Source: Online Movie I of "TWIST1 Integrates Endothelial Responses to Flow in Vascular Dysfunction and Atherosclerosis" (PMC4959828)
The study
The authors ask what TWIST does in endothelial cells, the cells lining blood vessels, in developing vessels and in adult arteries exposed to different blood flow. For the developmental part they use living zebrafish embryos.

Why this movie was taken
It belongs to a pair of time-lapse movies for a gain-of-function experiment, in which embryos were injected with twist1b mRNA, or with mCherry mRNA as a control. It is not certain which treatment this file shows. The line is most likely Tg(fli1:EGFP), in which endothelial cells are green; the label fills whole vessels rather than nuclei only. The paper examines the intersegmental vessels, which grow as sprouts in the trunk; related still images were taken by confocal microscopy at 24 to 27 hours post fertilization. Single panel, 58 frames; frame interval and exact ages are not stated. Scale bar 70 µm.

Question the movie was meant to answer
How do the intersegmental vessels and their endothelial cells behave over time in an embryo given this treatment?

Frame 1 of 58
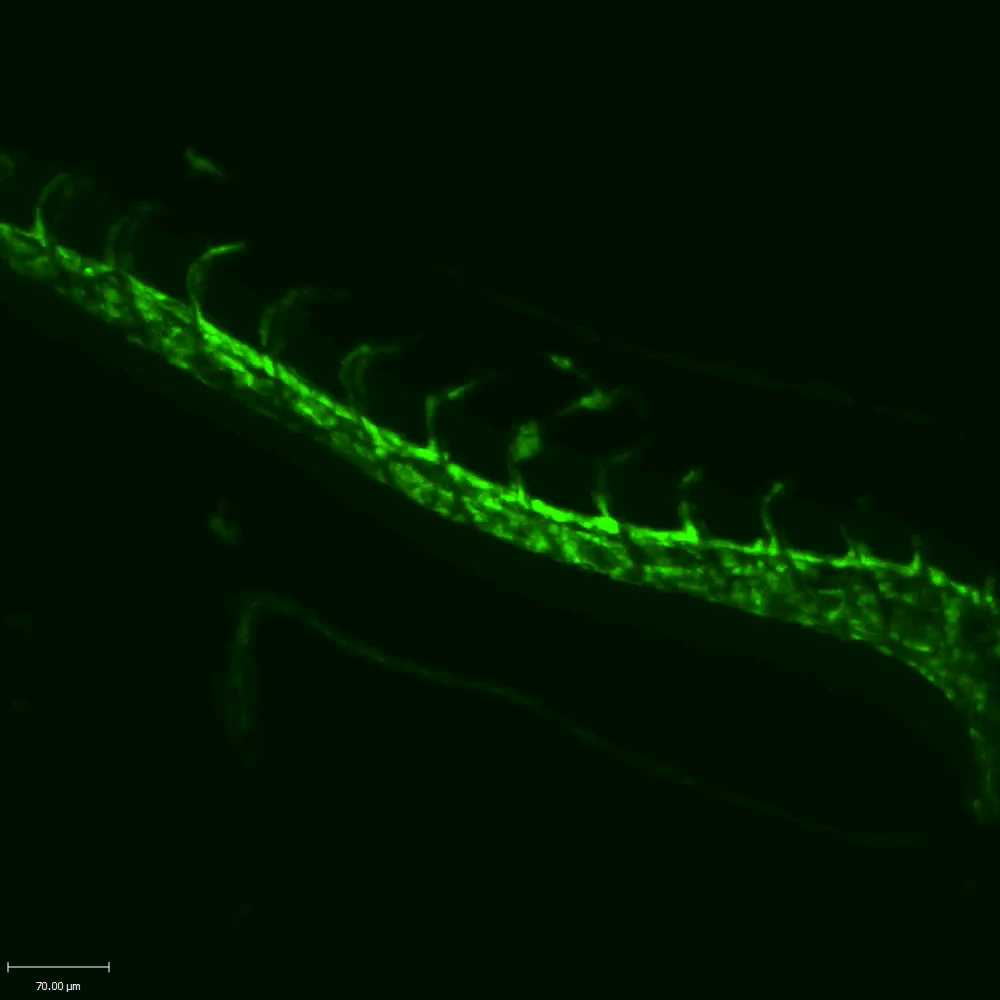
Endothelial cells of a zebrafish embryo are building the first segmental vessels of the trunk and tail. Fli1-driven EGFP probably fills their cytoplasm, revealing the dorsal aorta as the bright upper cord and, beneath it, the meshwork of the posterior cardinal and caudal vein, which widens into a plexus toward the tail. In normal embryos, VEGF induces selected aortic cells to become tip cells. These climb between the somites while Notch signalling holds followers back as stalk cells; at the dorsal side, neighbouring tips join into the dorsal longitudinal anastomotic vessel, and the sprouts later form lumens.

Sprouting is already under way here: one sprout leaves the aorta per segment, bending along the chevron of the somite boundary. Sprouts are long and curved toward the head but short buds toward the tail, matching the head-to-tail order of somite development. No tips have clearly joined. One mid-trunk sprout carries a swollen cell body, perhaps a cell rounding for division. A spindle and a smaller dorsal fragment lie beyond it, strung together by a dim strand, so they may be one stretched chain of cells. Another spindle beyond the front sprout tips shows no link; its identity is uncertain, since fli1 also marks some non-endothelial cells.

The experiment asks whether extra twist1b alters endothelial migration, division or cohesion. This single frame cannot reveal which mRNA was injected.

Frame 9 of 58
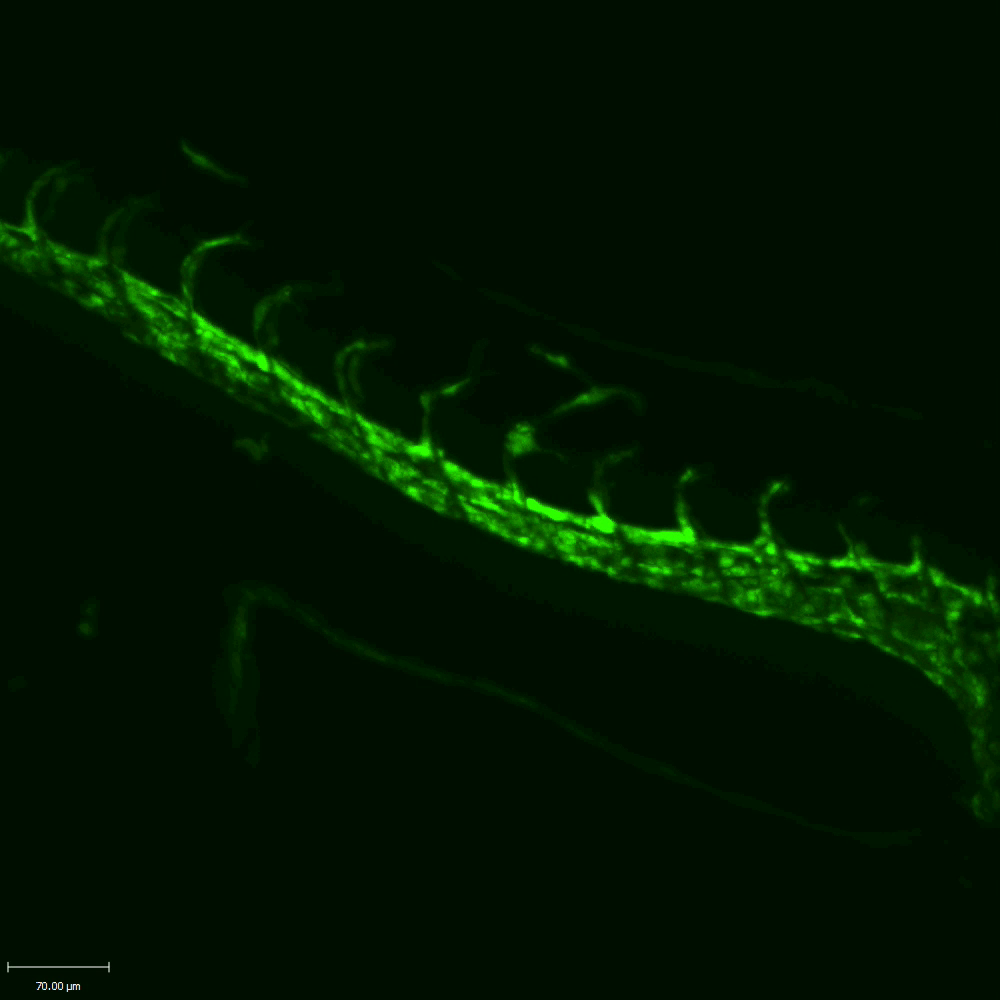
The endothelial tip cells are probing ahead of their bodies: the sprouts keep their order and stalk length, and no neighbouring tips have clearly joined, but two sprouts headward of the bulky cell raise thin tip processes by roughly 10–20 µm. A front sprout also splits its leading tip into a fine fork. These are probably filopodia sampling guidance cues before the cell bodies follow. Slight drift of the trunk makes smaller gains hard to judge.

The swollen cell on the mid-trunk sprout stays bulky without splitting and now has a ragged outline with a fine process, which weakens the earlier idea of rounding for division, though the frame interval is unknown. The spindle and dorsal fragment beyond it stretch, as does the lone spindle beyond the front sprout tips, so these cells are polarising. The strand between spindle and fragment stays dim but visible. Whether the mid-trunk cells belong to a stretched, broken or misguided sprout is open.

On the yolk side, an isolated labelled cell travels about 60 µm toward the vein, changing shape as it goes. It is probably an early macrophage, since fli1 also marks some myeloid cells.

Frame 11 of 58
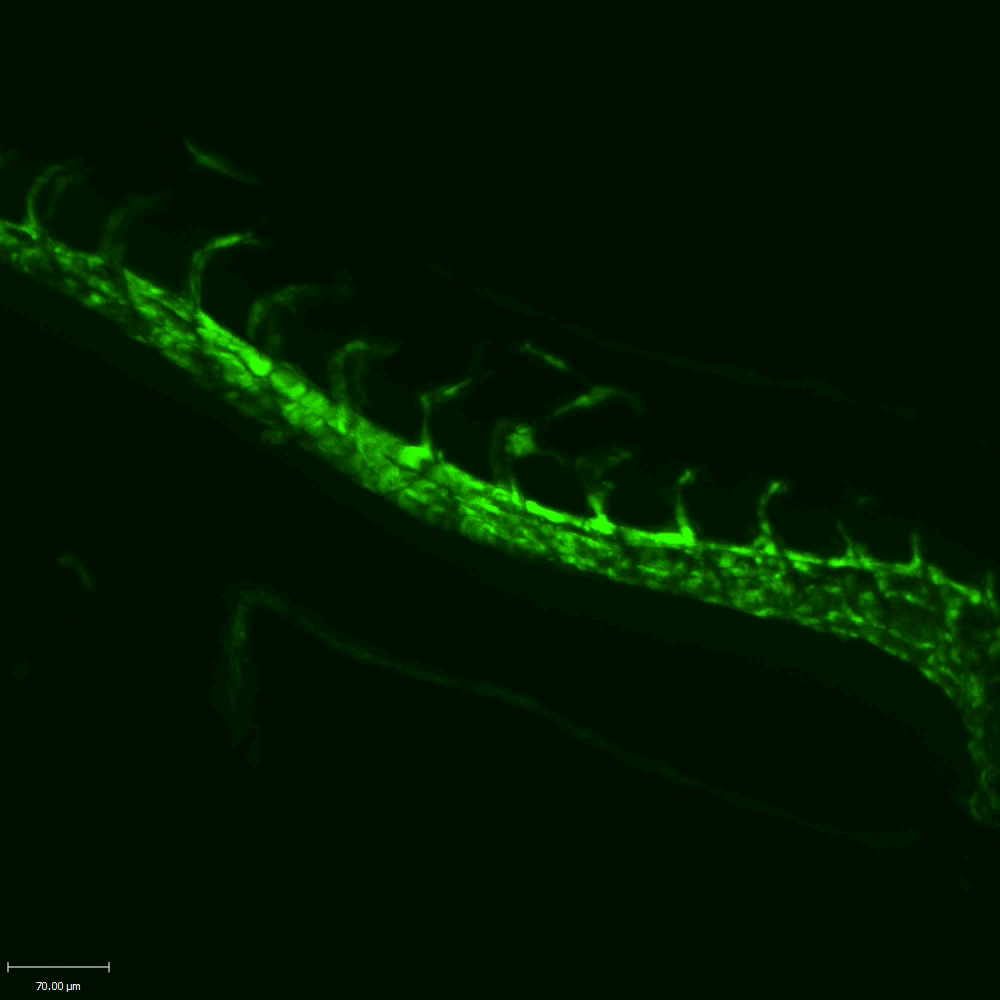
The trunk has probably twitched or rolled: between consecutive frames its front and middle thicken and blur together, and several sprouts smear or shift while the tail barely changes. Zebrafish embryos of about this age make spontaneous contractions, and movement during a confocal stack would make the aorta and vein look swollen. Real dilation would not displace the sprouts too, so I would not read this as lumen opening. No sprout clearly advances or joins its neighbour.

The shift does offer a new angle on the mid-trunk bulky cell. A faint stalk now curves past its headward side, so the cell may lie at another depth, perhaps beside a left–right pair of sprouts; its place on the sprout is less certain than I said.

On the yolk side, a second isolated labelled cell moves about 30 µm toward the trunk over both steps, stretching into a crescent, while the earlier traveller now lies against the vein. Independent crawling suits early macrophages.

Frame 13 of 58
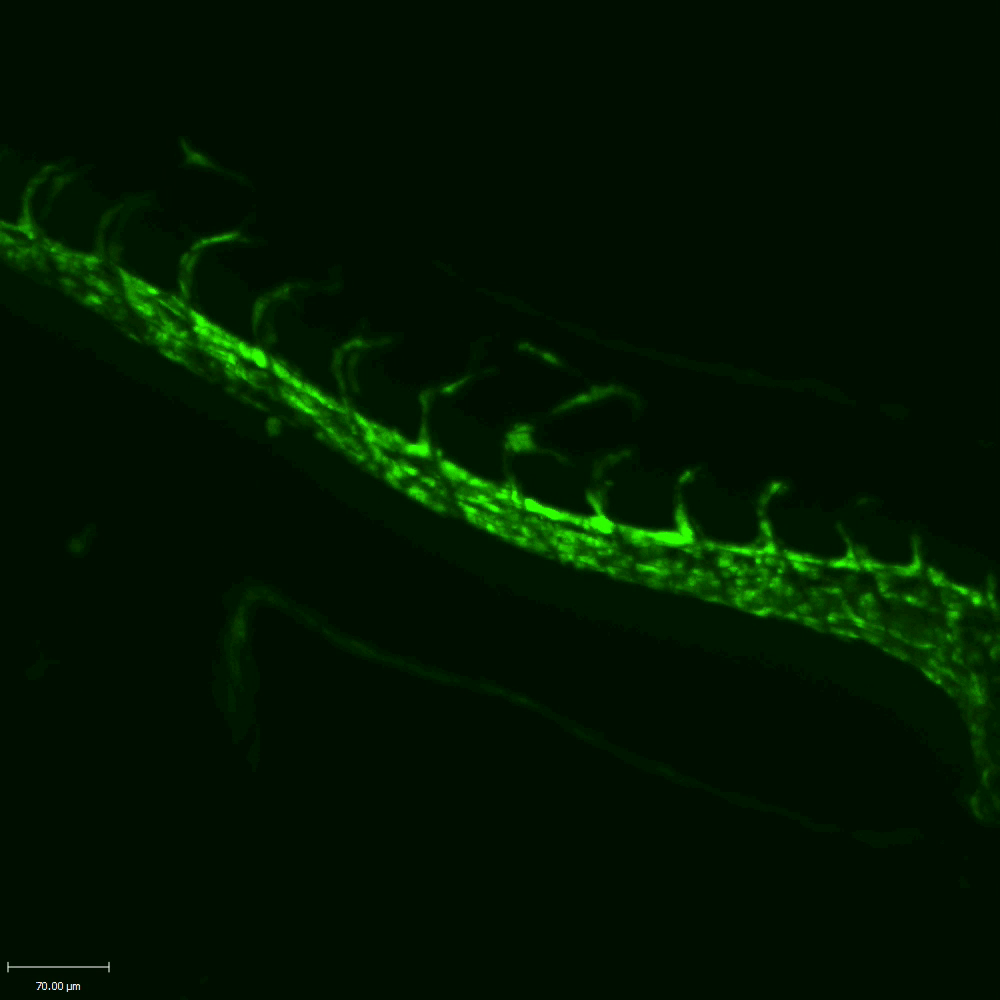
The trunk has relaxed after its twitch: the aorta and vein are narrow and well separated again by the first step and stay so, while the sprouts return to focus without clear lengthening or joining. This quick reversal supports movement over lumen opening.

Two thin, parallel strands now resolve in a sprout headward of the mid-trunk. They are probably the left and right sprouts of one segment seen through the embryo, though the two walls of one sprout could look similar. The bulky cell now sits over a stalk reaching the aorta and keeps its tailward process, so the headward offset was at least partly due to the tilt; attachment remains unproven.

Beyond the front sprouts, the isolated spindle cell gathers its body toward its headward end, leaving a thin tail, as a crawling cell might. On the yolk side, the crescent-shaped cell moves about 20 µm and becomes compact, while the earlier traveller pauses, rounded beneath the vein. Such rapid shape changes still suit macrophages.

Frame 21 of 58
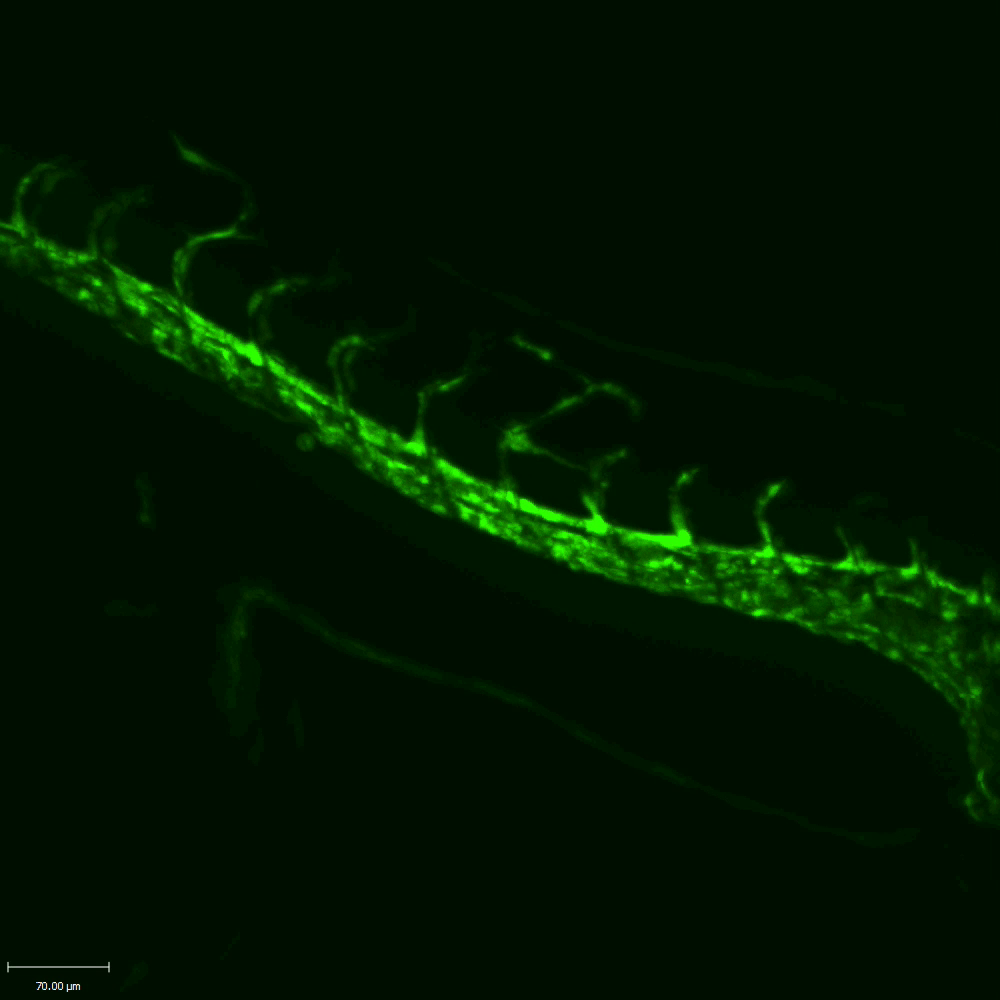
A sprout and a lone endothelial cell are linking up. Toward the head, the spindle cell beyond the sprout tips keeps its body and tail end nearly in place, while the forked tip of the sprout below rises and thickens toward it. The gap narrows from about 17 to 9 µm and then fills within one step, completing a thin S-shaped strand. This makes endothelial identity more likely, so "isolated" and "crawling" probably misdescribed a cell that belongs with this sprout. Either the sprout reached out to it, or a stretched neck too thin to detect has refilled.

At mid-trunk, the strand between the bulky cell and its spindle brightens. The bridge to the dorsal fragment fades almost to nothing, then returns as the spindle grows a short spike toward it. The bulky cell's tailward process reaches the next sprout. That link would lie well below the usual dorsal junction, so it may be a misplaced connection, though overlap at different depths could mimic contact. One sprout headward raises its thin tip by about 15 µm, while stalks barely lengthen. Which mRNA was injected remains unclear.

On the yolk side, the probable macrophages keep roaming: one travels about 25 µm tailward under the vein, another about 50 µm.

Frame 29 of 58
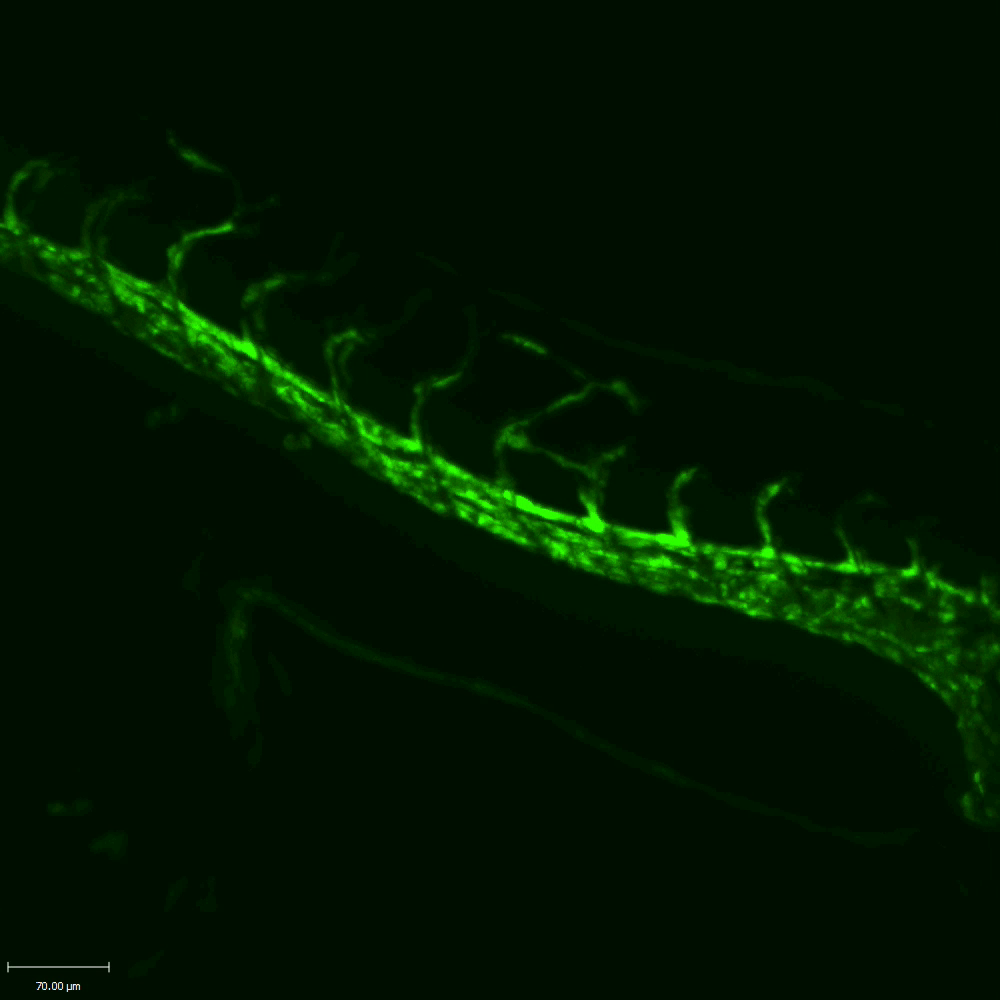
The mid-trunk sprouts are advancing again, mainly through their tip-cell processes. Three sprouts headward of the linked mid-trunk cells extend faint dorsal processes by about 20 µm, one of them forked, while their brighter bodies hold position apart from slight drift. This suits tip cells pushing out thin, actin-driven protrusions before their cell bodies follow. The tips still have not clearly joined into a dorsal longitudinal vessel.

The low link from the bulky cell to the next sprout persists and gradually thickens, so real contact is more likely than overlap. Cytoplasm may be filling the process, though a shift in depth could brighten it too. The bulky cell also looks flatter, with a clearer stalk to the aorta.

Near the head, the S-shaped strand's neck thins and dims without breaking, as the sprout below puts out a new side process tailward.

On the yolk side, one probable macrophage moves about 60 µm to near the vein while another stays beneath it, and several more come into view over the yolk.

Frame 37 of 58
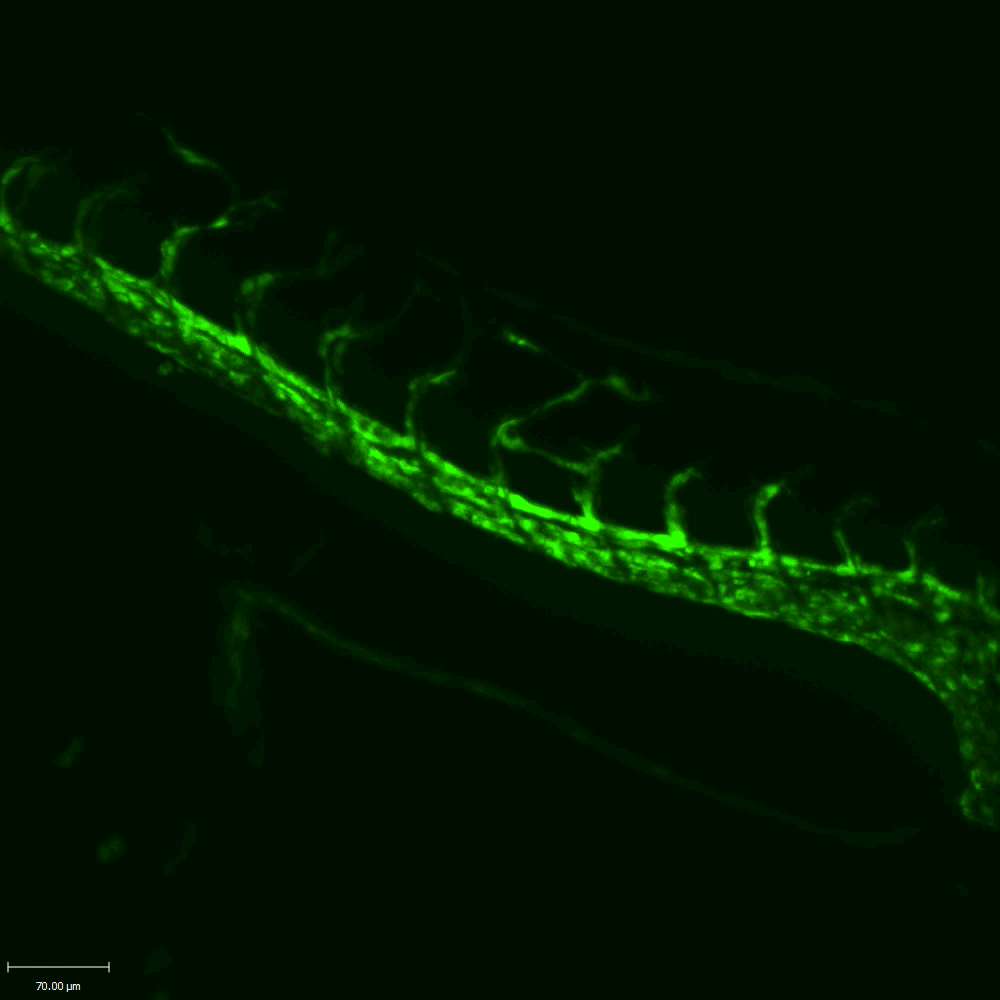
The endothelial tips are still probing and branching while the sprout stalks barely move. Growth is clearest in the youngest sprouts toward the tail. One has a dim tip that brightens and reaches tailward by roughly 10–15 µm, a late start that fits the head-to-tail order. On its headward neighbour, a tip that had seemed detached becomes continuous with the stalk, as though a thin neck were filling with cytoplasm. Toward the head, the side process on the S-shaped strand's sprout splits into fine forks, probably filopodia testing guidance cues. The strand's neck stays thin but continuous, so that contact is holding.

At mid-trunk, the bulky cell opens into a hook around a dark centre. It may be flattening into a curved strand, or it may hold a vacuole or early lumen; resolution cannot decide. Its low link to the next sprout persists, strengthening the case for a real connection. The spindle above it extends a little tailward, while the most dorsal fragment gathers its cytoplasm into a brighter core and its bridge dims, so these contacts are being remodelled. No continuous dorsal vessel has formed.

On the yolk side, a probable macrophage rounds up close beneath the vein.

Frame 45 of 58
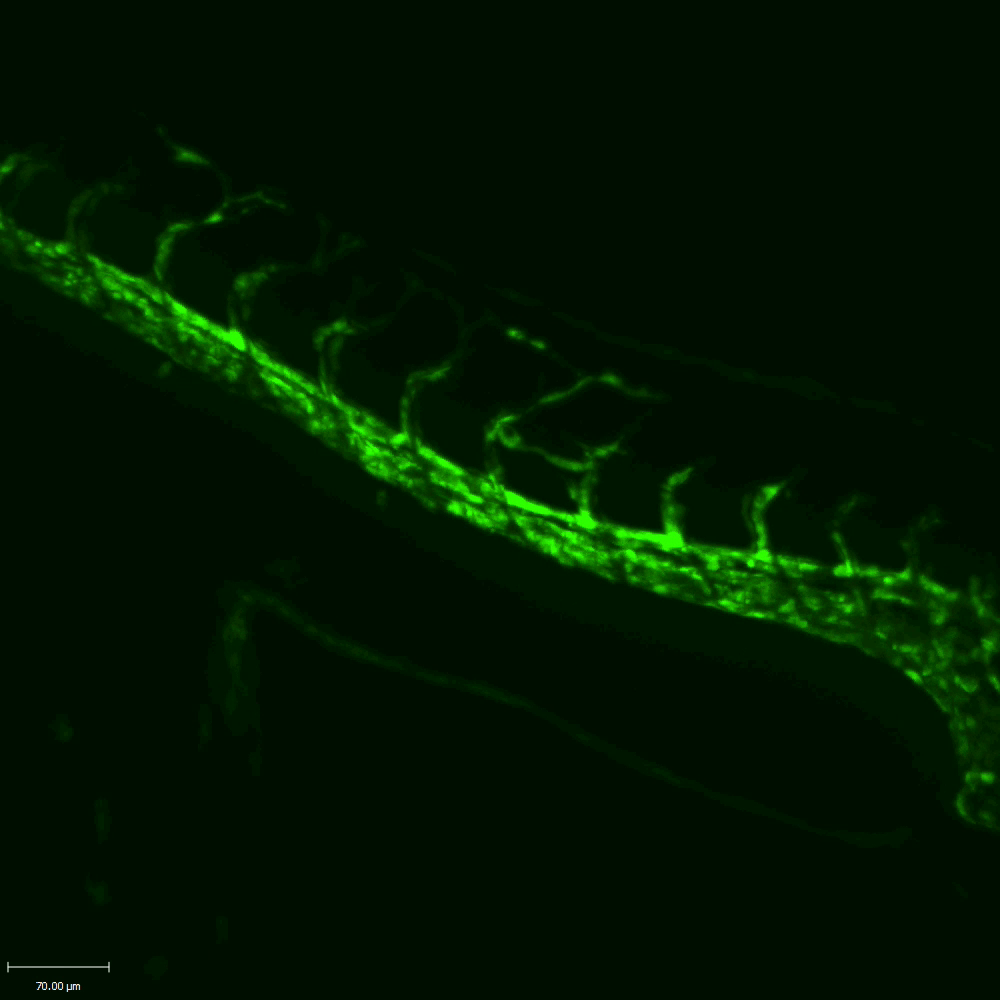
The endothelial sprouts at mid-trunk seem to be making their first dorsal contacts. The sprout just headward of the hooked cell had a faint tip rising free; its process now arches headward to meet, or nearly meet, the neighbouring tip. Another faint branch reaches tailward and appears to touch the dorsal fragment. These may be the first links of the dorsal longitudinal vessel, where tip filopodia typically touch before junctions stabilise (PMC8380458), but signal this dim cannot exclude overlap at different depths.

The dorsal fragment becomes more compact, then stretches and resolves into two bright spots about 20 µm apart late in the interval. Division would fit, but nuclei are not visible, and the same fragment carried two weaker spots in earlier frames that merged again, so cytoplasm beading in a thinning cell is more likely. Its bridge to the spindle below stays faint as the spindle extends tailward. The hook and low link persist, as does the S-shaped strand's neck, so these contacts are durable.

A probable macrophage emerges beneath the vein and travels steadily tailward along it, roughly 40 µm.

